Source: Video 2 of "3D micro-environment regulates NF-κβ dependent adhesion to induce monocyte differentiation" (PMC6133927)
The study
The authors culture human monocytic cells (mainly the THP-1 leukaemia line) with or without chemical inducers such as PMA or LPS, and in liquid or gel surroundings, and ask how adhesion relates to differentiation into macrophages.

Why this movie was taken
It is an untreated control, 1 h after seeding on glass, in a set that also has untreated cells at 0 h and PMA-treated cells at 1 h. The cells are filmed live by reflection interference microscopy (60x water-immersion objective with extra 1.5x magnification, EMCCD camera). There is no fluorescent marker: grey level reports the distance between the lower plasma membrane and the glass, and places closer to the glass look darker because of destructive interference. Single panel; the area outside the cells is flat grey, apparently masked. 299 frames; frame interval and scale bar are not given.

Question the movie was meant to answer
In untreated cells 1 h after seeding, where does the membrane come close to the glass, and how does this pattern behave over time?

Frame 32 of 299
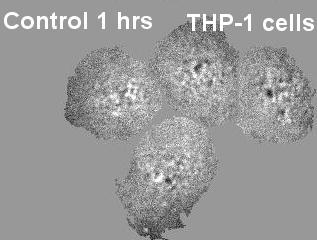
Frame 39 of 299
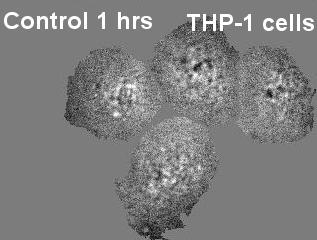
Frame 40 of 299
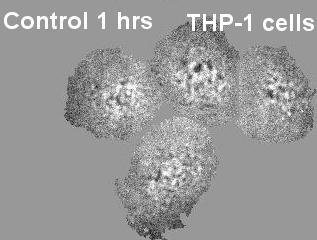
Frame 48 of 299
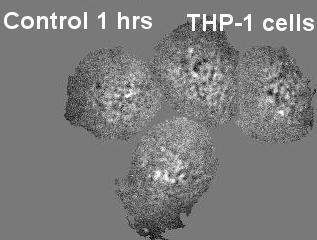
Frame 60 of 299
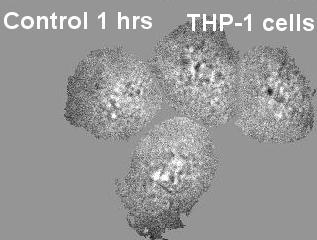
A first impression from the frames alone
One spot in the upper cell switches between low and high states for nearly the whole movie. Seen: a dark dip holds from about frame 15 to 90. Raised membrane is there around 109-111, and a compact raised lobe stands almost at the same place from about 165 to 240. Dips replace it at about 246-261, and a lobe returns at 271-299 with a dip beside it from 278. The positions differ by only about one or two patch widths. Established: free membrane undulation should not favour one place for this long. Inference: a lasting local structure (cortical actin patch, membrane-cortex attachment, centrosome or Golgi region, or a docked organelle) may switch the membrane between two height states. Because interference is periodic, a reversal in grey level could also come from crossing an interference order.

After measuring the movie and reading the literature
Restless membrane patches; two-state switch not shown
Under one untreated monocyte a small membrane area moves toward and away from the glass unusually strongly and slowly, but it consists of two neighbouring patches, a switch between two fixed states is not shown, and similarly restless patches occur under all nine cells measured.

The decisive tests first: dual-wavelength imaging and actin or organelle markers cannot be run on this movie. The two tests that could be run came out against the claim or weak: return to the site is P=0.06 and bimodality is seen at 1 of 5 points and 0 of 4 averaged points. The second test misses slow switches (0 of 10 found with sigma-12 steps), so bistability is unsupported rather than excluded.

What is seen: after removing the frame-to-frame grey offset shared by mask and cell (r=0.997), and with drift under 0.1 px, the membrane at (198,66) is dark at frames 21-90 and bright at 101-140, and does not return to dark. Ten pixels away, at (208,67), it is dark at 111-120 and 141-150, strongly bright at 171-240, dark at 241-270, then bright again. The traces correlate at only 0.1-0.2 and are opposite at 111-120. The first reader joined two neighbouring patches into one spot.

The area is lively: 3.26 times the median amplitude of the restless core, against 2.34 at most in 20 matched random fields, and slower than the rest (0.61 against 0.26 at lag 10). But the same excess is present in 9 of 9 cells in four movies, including untreated 0 h, PMA-treated and RAW cells, so the spot is not special.

Some memory of place is real in part of the sample. The amplitude maps of the first and second halves agree clearly beyond simulation in 4 of 9 cells, sit at the edge in 3 and lie within the null in 2. In the upper cell this does not come from the spot: excluding it raises the correlation from 0.34 to 0.39.

Best reading: slow, uneven undulation of a weakly attached membrane. The cause of the unevenness is untested; cortex, attachment, organelles or the local interference slope would look alike.

The source paper already describes transient dark puncta in what appears to be this field and plots dwell times of mostly about 3-7 s at 1 h, with kymographs; Fig. 3 has only static images, and Fig. S4a could not be seen. The nearest opened paper shows T-cell contact spots fluctuating in place for seconds; uneven basal fluctuation maps are known in HeLa cells. What remains is a modest spatial memory in 4 of 9 monocytic or macrophage-like cells. Low interest.

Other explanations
1. A lasting structure toggling this spot between two heights, about 12%. For: the strongest deviation is near the site in 7 of 8 windows; p=0.03 at one of 5 points and 0.02 at (198,67) in an earlier run. Against: the return rate is P=0.06; 0 of 4 averaged points bimodal; two weakly correlated patches. Slow two-state switching cannot be excluded, because the test detects 0 of 10 with sigma-12 steps. 
2. Interference-order crossing, local optical slope or organelle reflection as contributor to the reversals or hot patches, about 15%. Not testable with one wavelength. 
3. Display, camera or drift artefact, under 2%. 
4. Early podosome-like protrusion, under 5%; no actin marker.

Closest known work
PMC4361759 (opened, passages; nearest): T-lymphocyte contact spots by TIRF, about 0.4 um, lifetimes under 1 s to a minute or more, little lateral movement, independent 5-10 s displacements. Same: spots fluctuating in place for seconds. Differs: cell, optics, microvillus tips. 
PMC10787898 (opened, passages): HeLa interference maps show uneven basal fluctuation amplitude and tension; it cites Biswas 2017 on transient heterogeneities, which I did not find or read. 
PMC6133927 (source, opened): transient puncta and dwell times in what appear to be the same cells. 
PMC4600712 (opened, passages): human macrophage fluctuations of 40-50 nm, about 0.8 s relaxation; no site maps. 
PMC10202956 (abstract only): podosome height oscillations. 
Left as new: the half-to-half memory of restless places in monocytic cells (4 of 9 cells clear), not the spot or a switch.

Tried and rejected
Two-state bimodality: mostly negative, but blind to slow steps. In a check, 9 of 25 peaks in the PMA movie were below p=0.05, so two-level traces may exist there; the amplitude scale of a check for the other two THP-1 movies used a wrong mask, so its amplitudes are not used. Return to site in eight windows: P=0.06 for the upper cell. Drift and gain artefacts rejected. Half-map test: first version unusable, redone. A check gave no output; redone.

